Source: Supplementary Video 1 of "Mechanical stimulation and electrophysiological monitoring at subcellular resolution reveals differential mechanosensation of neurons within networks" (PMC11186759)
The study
The authors combine atomic force microscopy, a high-density microelectrode array (HD-MEA) chip and long-working-distance fluorescence microscopy, to press on single cultured neurons and measure their stiffness while recording their electrical activity.

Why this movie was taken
It is part of the description of the set-up, showing optical imaging of neurons growing on the opaque electrode chip. Cortical neurons from embryonic day 18 Wistar rats were seeded on the chip and infected with adeno-associated virus to express the calcium sensor GCaMP6s (shown in grey, brighter when calcium rises). They were filmed at 18 days in vitro while the chip recorded electrical signals, which are not shown here. No mechanical stimulation or drug is described for this recording. Single panel, widefield fluorescence; the electrodes of the chip are spaced 17.5 µm apart. The printed clock runs from 102.198 to 263.401 s over 424 frames, about 0.38 s apart if evenly spaced. The length of the scale bar is not stated.

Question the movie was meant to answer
Does the calcium signal of the neurons change over time without applied stimulation, and if so, in which cells and when?

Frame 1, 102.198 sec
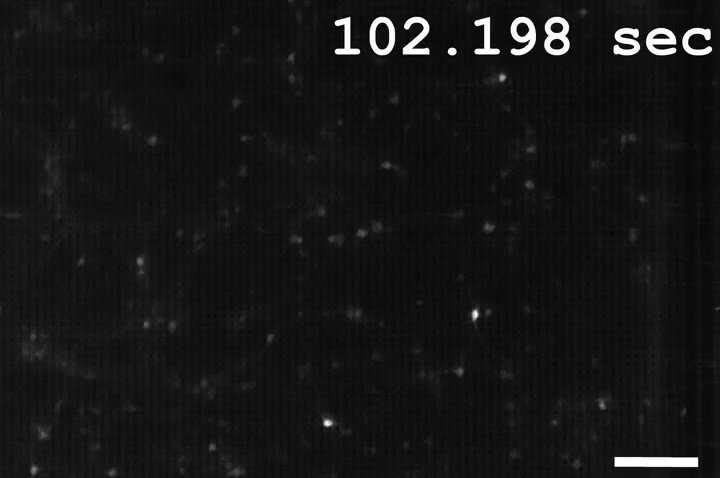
Rat cortical neurons, 18 days in culture, have settled on the electrode chip as a scattered network, and those infected by the virus make GCaMP6s, which brightens when calcium binds its calmodulin domain. In cultures of this age, excitatory and inhibitory synapses are usually working, and neurons often fire in spontaneous, network-wide bursts. Each spike opens voltage-gated calcium channels, and synaptic input adds calcium through NMDA receptors; pumps and exchangers then clear it. GCaMP6s rises over a few hundred milliseconds and decays over a second or more, so it reports bursts better than single spikes. With nothing pressing on the cells, the recording asks whether the network generates activity by itself, and whether cells act singly or together.

At this moment most labelled somata are dim and a few shine strongly, with short stretches of neurite visible beside some of them. That pattern fits a largely quiet network resting at low calcium, but one frame cannot prove it: a bright soma could be firing, could carry more sensor, or could be an unhealthy cell with persistently high calcium. Uninfected neurons and most fine axons and dendrites probably go unseen, so the dark spaces need not be empty. Changes within each cell over time will separate these possibilities.

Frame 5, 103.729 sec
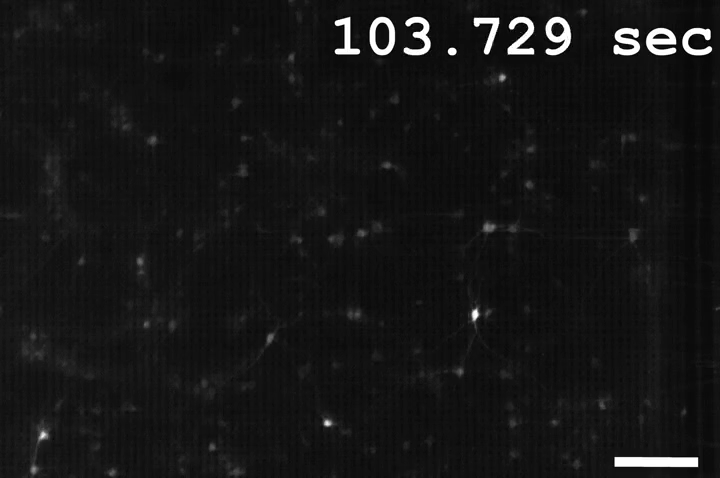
Several neurons fire together here without any stimulus. GCaMP6s stays nearly flat until 103.338 sec, when only a neuron in the far lower corner has just begun to brighten. Within the next frame interval (about 0.4 s) that neuron rises steeply together with a neighbouring pair, a neuron further toward the edge on their side and one across the field. Neurites light up along with these somata, and the already bright neuron below the pair gains signal and shows its neurites too. This fits spikes opening calcium channels through soma and dendrites, probably recruited by fast excitatory synapses. The corner neuron's slight lead could mean it fired first, but at this sampling one early cell says little about who drives whom, and chance coincidence remains possible until the event recurs.

Most labelled neurons do not change, so this is a partial event, or the start of a larger one, or the rest fired too few spikes to detect. The bright soma near the bottom centre and a dimmer one toward the scale bar fade gradually, suggesting calcium being cleared after earlier activity rather than simply high sensor expression.

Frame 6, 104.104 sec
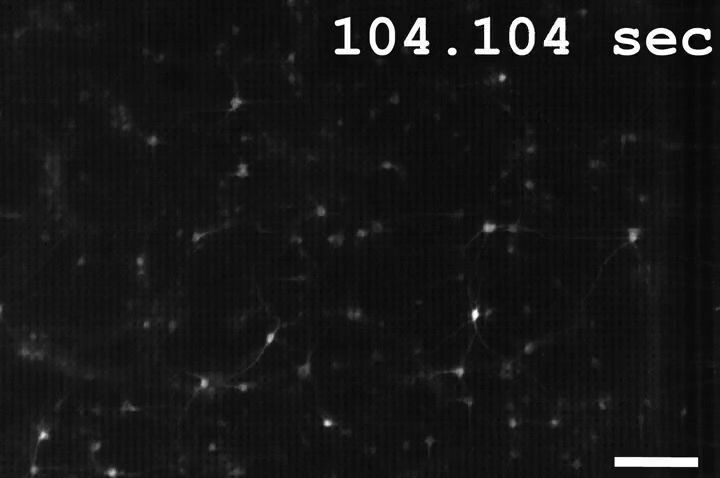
The event has grown into a network burst, which settles the earlier question: the first cells were the start of something larger. Within 0.375 s, some twenty further neurons raise their calcium across the culture, including several in the upper left, a cluster in the lower left and others below the bright neuron near the centre right. The pair's brighter cell, the far-edge neuron and the one across the field keep climbing, while the lower-corner neuron has already passed its peak. The neuron near the far edge now shows a long process curving toward another newly active soma, so calcium is rising in neurites too.

Recurrent glutamate excitation probably recruits these cells; in rat neocortical cultures AMPA and NMDA receptors are the main excitatory mediators of network bursts (PMC6742722). They light up scattered rather than along a moving front, as expected if long axons carry the activity, although GCaMP6s's slow rise could make simultaneous firing look staggered. Many labelled somata, notably in the upper right, barely change; they may be weakly connected, inhibited or unhealthy, or fire too little to detect.

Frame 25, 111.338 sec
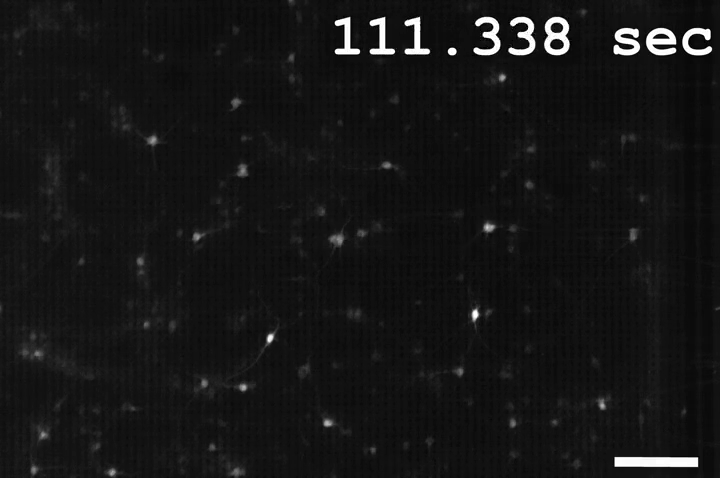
The network fires together twice more in these 7 s, before the first burst has fully decayed. Between 106.0 and 106.4 s the centre-right pair rises again, followed within a frame by the far-edge neuron, the neuron left of bottom centre, several upper-left cells and a large central neuron that had stayed dim in the first burst. It now fills its dendrites, so it was healthy and carried working sensor, and needed stronger or differently timed drive. By 110.2 s the pair, the neuron left of bottom centre and upper-left cells step up once more, joined by the bright neuron below the pair. Recurrence in the same cells makes chance coincidence unlikely and points to synaptic links or shared input.

Between volleys calcium falls smoothly as pumps and exchangers remove it, slowly in the large central neuron (half gone in about 6 s), and the far-edge neuron's long process fades. A neuron near the scale bar rises by 108.7 s, apart from the volleys, and an upper-left neuron and one above the large central cell add a step at 108.3 s. The pair's brighter cell stays lit because it fires again every 2 s or so.

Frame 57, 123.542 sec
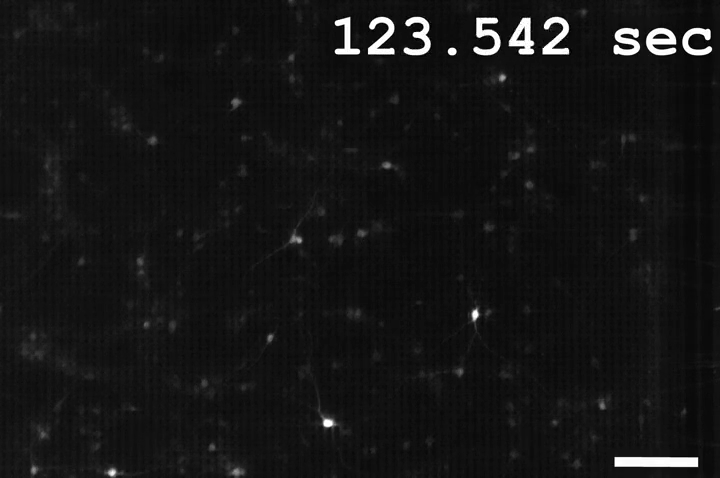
The recurrent group fires once more near 113.5 s and then falls quiet for about 10 s, leaving individual neurons to carry the activity. At 113.2 to 113.6 s the centre-right pair, the far-edge neuron, the neuron left of bottom centre and two upper-left cells step up together; one of these is the upper-left neuron whose bright flash then fades. All of them afterwards decay without interruption, the pair losing half its signal in about 3 s, which shows how fast calcium and sensor recover when firing stops.

Meanwhile the bottom-centre neuron climbs in steps at 114.8, 116.7 and 119.7 s and steps up again at 123.5 s, filling a dendrite. That sawtooth fits repeated brief bursts, each refilling calcium before the last is cleared. A previously inconspicuous neuron beside the large central one fires at 116.3 and again at 121.6 s, its long processes lit.

The bright neuron below the centre-right pair dims until about 120 s, then surges with its neurites by 121 s. Its brightness therefore depends partly on firing, not just on sensor content or damage. A bottom-edge neuron brightens at the same time, perhaps through shared input, though two cells could coincide by chance.

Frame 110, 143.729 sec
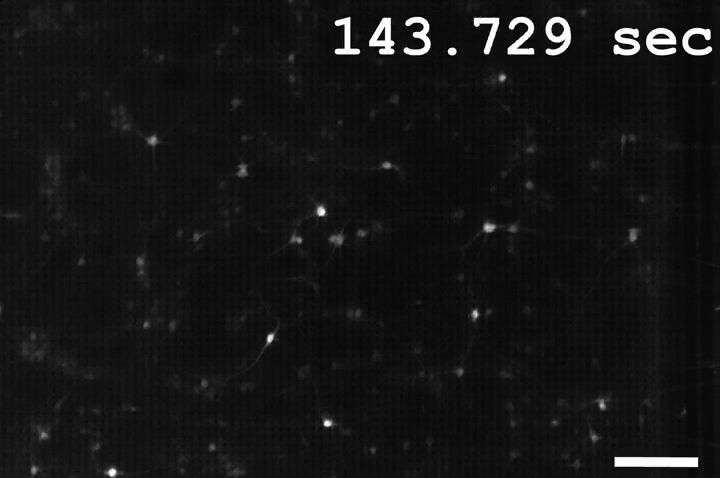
The recurrent group comes back after about 14.5 s of quiet and then fires every 3 to 5 s. Near 128.3 s the pair, the neuron left of bottom centre, an upper-left cell, one left of the central group and the bright neuron below the pair rise within one or two frames. The far-edge neuron joins at 133.1 s. At 136.1 s the large central neuron takes part too, lighting its dendrites. Further volleys follow near 140.5 s and in the last frame, where both partners of the pair step up again. Such regular return of the same cells makes chance coincidence very unlikely; recurrent excitation or shared input probably drives them, with a few seconds needed for cells and synapses to recover.

Two cells near the centre keep looser time. The neuron beside the large central one fires in several steps before 129 s and again at 135.0 s; the neuron above it switches on at 130.0 and 135.3 s and stays bright through repeated steps. Because the large neuron rises with the distant group, a local relay is not needed to explain it.

The bright neuron below the pair decays from 129 s almost to the end, and the lower-left neuron fires separately at 124.7 and 133.8 s.

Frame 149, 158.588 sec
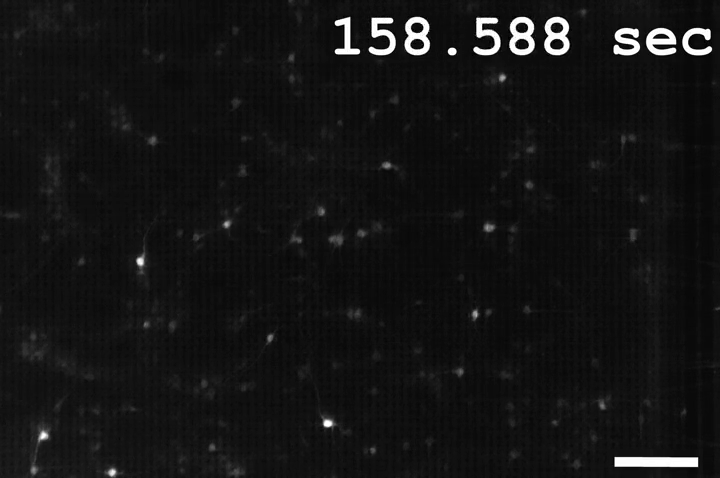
The network fires together again at both ends of a 7 s gap, and separate neurons fill the time around these events. At 144.1 s the volley that began in the previous frame spreads to the left-side neuron and the bright one below the centre-right pair. Near 150.8 s about fifteen neurons rise within two frames: the pair, the far-edge neuron, the large central neuron, the neuron left of bottom centre and upper-left cells, several with their neurites, then the left-side neuron and a bottom-edge one. The left-side neuron, dim until now, therefore climbs mainly by joining shared events, and stays high because it clears calcium slowly. Near 154.5 s the pair rises again with little company, so these two cells are more tightly tied to each other than to the rest.

Other neurons follow their own timing. The bottom-centre neuron dims by about 149 s, then steps up repeatedly and fills a dendrite; the lower-left neuron fires at 153.3 and 157.8 s, and one left of the central group comes on at 155.9 s. The neuron above the large central one declines after 151 s.

The bright upper-right soma barely varies, so high sensor content or persistently raised calcium explains it better than discrete bursts.

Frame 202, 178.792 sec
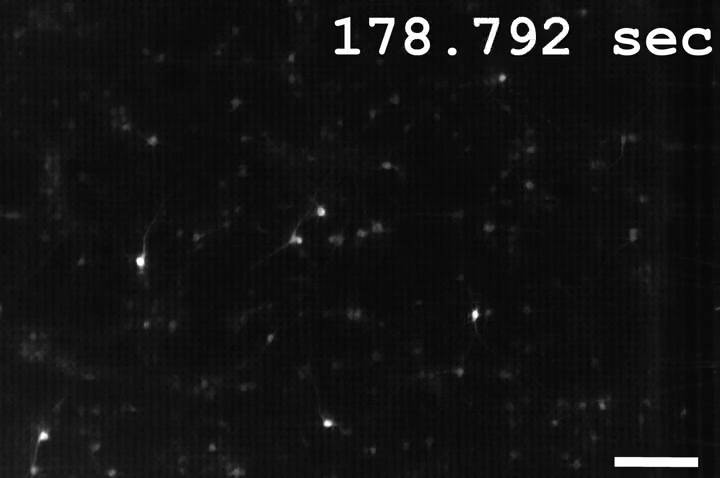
The recurrent group fires four times in these 20 s, near 159.4, 163.3, 166.6 and 172.8 s, and is then silent to the end. The first and last volleys each recruit about twenty neurons. At 159.4 s the pair and the neuron left of bottom centre rise with several upper-left and upper-central cells; at 172.8 s the pair, the far-edge neuron and the left-side one lead, and the bright neuron below the pair follows a frame later. The far-edge neuron barely joins at 159.4 s and the large central neuron is clearly recruited only at 166.6 s, so a stable core fires with changing partners, probably because recent activity and inhibition alter who reaches threshold.

The bright neuron below the pair dims until 168.1 s, then surges within about 0.8 s and fills several neurites; its second step comes with the volley at 173.1 s. Two abrupt discharges, each cleared only slowly, explain its high level at 175 s.

The neuron beside the large central one fires at 160.1 and from 167.0 s, and the neuron above follows only at 173.1 s. Delays of seconds are too long for simple synaptic relay. The lower-left neuron falls silent after 158 s and recovers at 174.2 s, while the pair decays uninterrupted.

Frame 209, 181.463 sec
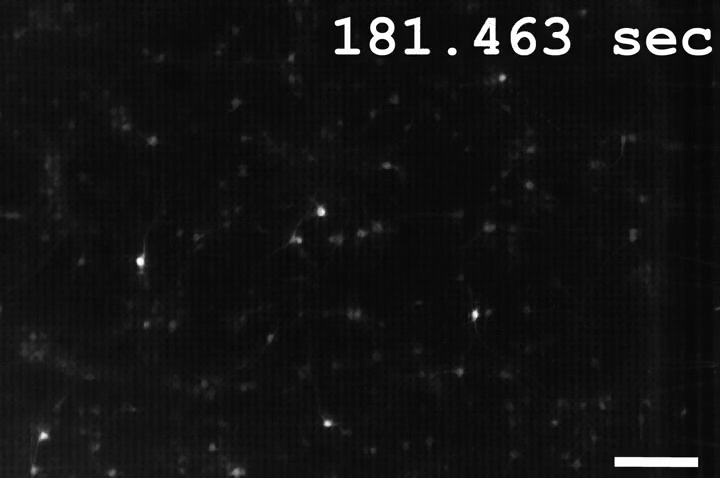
The network stays between bursts for almost all of these 2.7 s, and several of the neurons that were most active are clearing calcium. The bright neuron below the centre-right pair, the left-side neuron and the central neuron with the long processes all lose signal from their neurites while their somata remain visible. The lower-left neuron and one near the scale bar also dim. These declines are gradual, which fits slowing or stopped spiking followed by pumping and exchange, further smoothed by GCaMP6s's slow calcium release. Thin neurites have more membrane per volume and often clear calcium faster than somata, though their weaker signal would also drop below detection first.

The neuron above the central group fires again at about 180.3 s as its neighbour fades, so the two are not locked together; a bottom-edge neuron brightens at the same moment. In the last frame both centre-right partners begin to rise while every other labelled cell is still flat or falling, so a new event may be starting with them. Most upper-right cells barely change, so the fading elsewhere is unlikely to be a field-wide loss of illumination or bleaching.

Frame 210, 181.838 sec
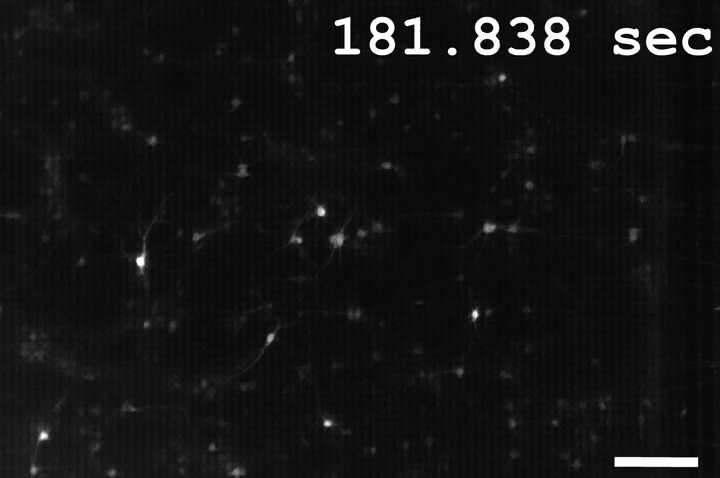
The recurrent group fires again, ending about 9 s of quiet. The centre-right partners, which had begun to rise one frame earlier, now climb steeply, and within 0.375 s calcium also rises in the large central neuron, the neuron left of bottom centre and a few upper-left and lower-left cells, a little over a dozen neurons in all. Dendrites and long processes light up with the somata, as expected if spikes and synaptic input open calcium channels throughout each cell. The pair's head start fits a leading role, though an earlier unlabelled cell could drive everyone; other cortical cultures contain neurons that regularly fire first in network bursts (PMC3704672).

The pair, the large central neuron and the neuron left of bottom centre also rose together near 151 s, so they probably belong to a repeatedly recruited group sharing synaptic input. The large central neuron, dim in the first burst, joins promptly here, so recruitment varies between events. The left-side neuron, which had been clearing calcium, relights its process and so remained excitable.

The neuron above the central group, the one beside it, the bright one below the pair and most upper-right cells hardly change. They may be weakly driven, or in the brightest cells a small added response may be hard to see.

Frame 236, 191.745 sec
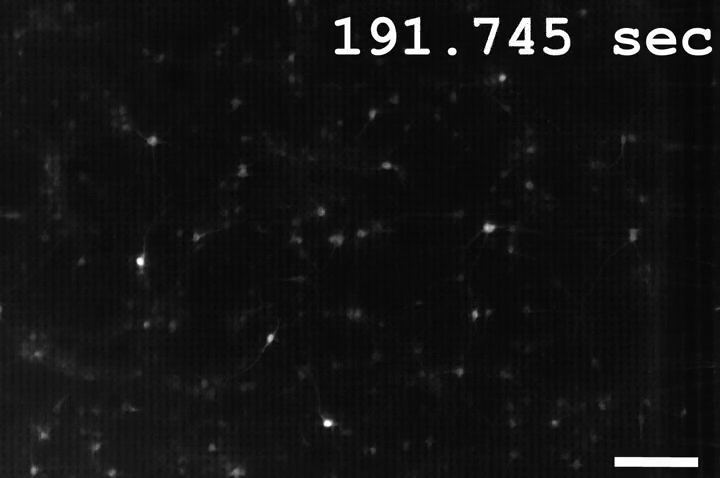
The burst at 181.8 s does not spread much further, but two more shared volleys follow within 7 s. The large central neuron and the neuron left of bottom centre lose calcium by 185.3 s, while the bottom-centre neuron surges at 183.7 s with its dendrite and stays high, probably by repeated firing.

The network fires together again near 185.8 s. Both centre-right partners, the far-edge neuron, the neuron left of bottom centre and several upper neurons rise, including two upper-central cells that took little part at 181.8 s. The large central neuron does not join. A third volley at 188.7 s relights the pair, the far-edge neuron, the neuron left of bottom centre and upper-left cells, and recruits a small neuron beside the pair's dimmer partner. The recruited group therefore overlaps between events without being fixed, perhaps because recently active cells and synapses are still recovering.

The neuron beside the large central one fires by itself at 184.5 s. The neuron above the central group, the bright one below the pair and the lower-left neuron mostly decline, each at its own pace, as calcium is cleared after their separate discharges.

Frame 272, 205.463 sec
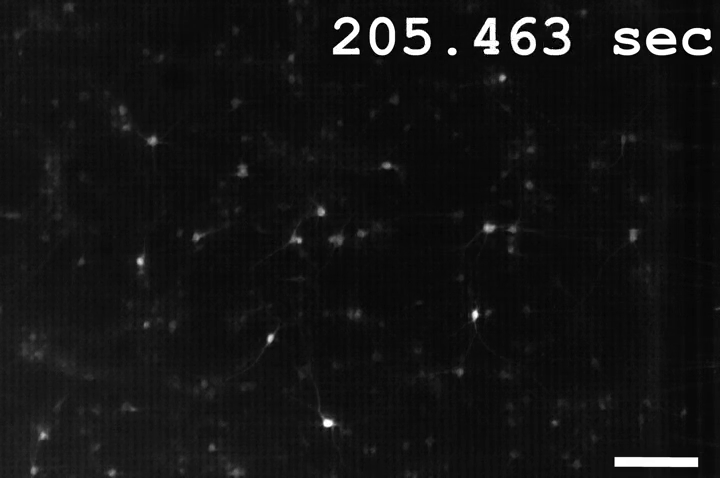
The recurrent group fires four more times, near 192.5, 198.4, 201.3 and 205.1 s, with looser activity between. The centre-right pair, the far-edge neuron and the neuron left of bottom centre rise in all four, further supporting coupling or shared drive. The bright neuron below the pair surges with its neurites at 192.5 s in the same frame as that volley, and at 201.7 s one frame after another, so shared drive may trigger it too. Each time it rises within about 1 s and then decays slowly, which marks a brief intense discharge followed by slow clearance.

The large central neuron joins clearly only near 198.4 s, when the left-side neuron also fires. It had been left out or weakly recruited since 181.8 s, consistent with slow recovery or a need for stronger input.

Near the centre, the neuron beside the large one and the neuron above both brighten by 196.3 s, about 2 s before the volley. A lag of seconds is too long for simple synaptic transmission, so this need not be a relay. The bottom-centre neuron stays high and refills its dendrite from 202.4 s, at times when the group is silent.

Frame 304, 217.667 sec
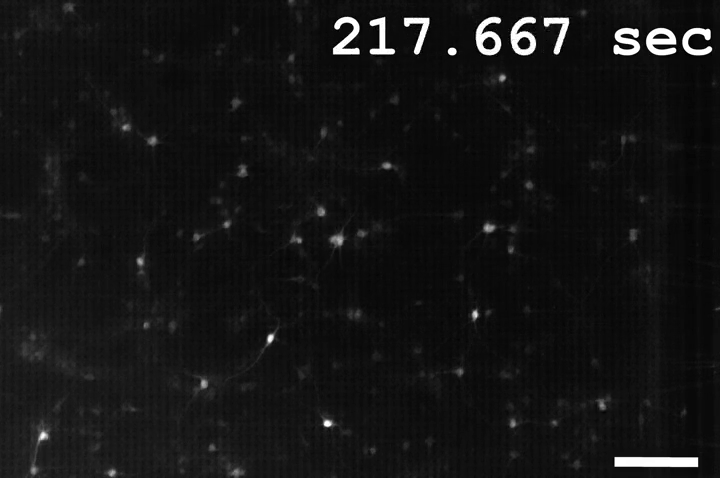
Overlapping groups of neurons fire in three shared volleys, near 209.4, 213.3 and 216.9 s. The centre-right pair, the far-edge neuron, the neuron left of bottom centre and upper-left cells rise in the first, followed by the bright neuron below the pair; a bottom-edge neuron also fires, but the large central neuron hardly changes. By 213.5 s the pair brightens again, one frame ahead of most others, and this time the large central neuron lights its soma and dendrites, with an upper-central cell and an upper-left one. Shared synaptic drive probably links these cells, while each one's recent history and inhibition may decide who joins.

The pair loses half its signal in about 3 s, whereas the large central neuron takes about 7 s, as after its earlier discharges. A decay time that repeats within one cell suggests a fixed property, such as slower clearance or more sensor, rather than a longer spike train.

At 216.9 s the pair and the neuron left of bottom centre fire with the lower-left neuron, whose process lights up; one below and left of centre, one left of the central group and one near the scale bar come on within about a second. The bottom-centre neuron and the bright one below the pair lose neurite signal as calcium is cleared.

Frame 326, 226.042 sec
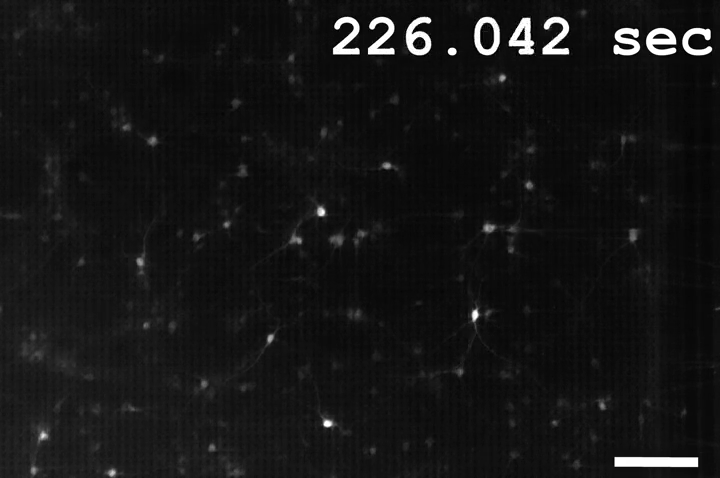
The recurrent group fires incompletely near 220 s, and a fuller event then builds from 224.9 to 226.0 s. At 219.6 to 220.7 s the pair's brighter cell, the far-edge neuron, upper-left and upper-central cells, the neuron above the central group and a bottom-edge one rise in a spread of about 1 s, while the pair's dimmer partner and the neuron left of bottom centre stay out. Even closely tied cells can therefore fire apart. A neuron above the pair had fired separately by 218.8 s; it loses its signal slowly.

The second event starts with the bright neuron below the pair, which surges at 224.9 s and fills several neurites, and with the neuron above the central group. The neuron beside the large central one follows at 225.3 s, lighting its long processes. In the last frame the pair with its neurites, the far-edge neuron and its curving process, the neuron left of bottom centre, the left-side and lower-left neurons rise together. Shared synaptic drive probably links them, though the early cells could equally have fired by chance just before. The large central neuron, which fired strongly near 213.5 s, rises only slightly, consistent with recent activity leaving it less excitable, or with weaker input.

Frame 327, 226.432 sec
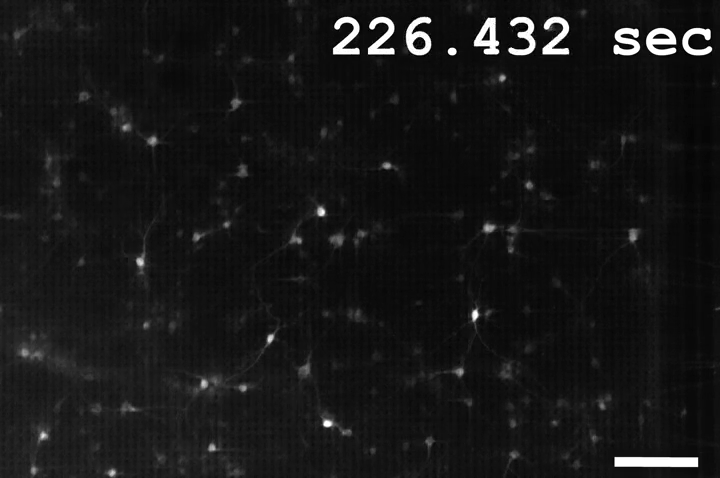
Neurons across the culture fire together in the broadest burst so far. Within 0.39 s calcium rises in about 45 cells, roughly twice as many as in the corresponding frame of the first burst: several in the upper left, one with its process lit, a lower-left cluster with diffuse signal around it (probably dense or out-of-focus neurites), a neuron above the bottom-centre cell and others along the bottom edge. Left of the central group, one neuron brightens and a process is visible between it and an already bright neighbour; the left-side neuron climbs further. The pair, the far-edge neuron and the neuron left of bottom centre began one frame earlier, as they did at 103.7 s, so the recurrent group again fires ahead of the wider culture.

Recurrent excitation probably recruits these scattered cells once enough neurons are firing. The neuron above the bottom-centre cell and others last lit in the first burst, so they need an unusually strong or widespread volley to reach detection. The bright neuron below the centre-right pair and the one above the central group barely change; near-saturated sensor could hide added spikes. The central group also responds little, so recruitment remains selective.

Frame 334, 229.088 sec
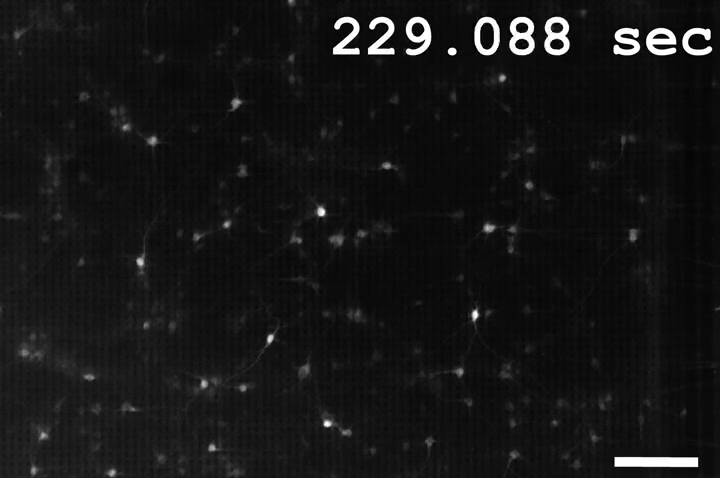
The burst recruits a few more neurons for one or two frames and then decays over the next 2 to 3 s. An upper-left neuron keeps climbing until 226.8 s, one lower-left neuron lights up only then, and the second of the two neighbours left of the central group brightens at the same time. After that most recruited cells fall gradually: the lower-left cluster and the diffuse signal around it fade, as do several bottom-left cells. The neuron beside the large central one dims and loses its long processes, and the bright one below the centre-right pair loses neurite signal. This fits pumping and exchange after spiking stops.

A brief second volley interrupts the decay. The pair dims until 227.198 sec, then both partners brighten by 227.948 sec with their neurites, together with the neuron left of bottom centre and the neuron above the central group, while the far-edge neuron keeps falling. Leftover shared drive probably re-excites part of the recurrent group, and it is spread across the culture rather than confined to one side. The late lower-left neuron, the left-side neuron and the bottom-centre one remain visible largely because their calcium is cleared slowly; no further rise is needed to explain them.

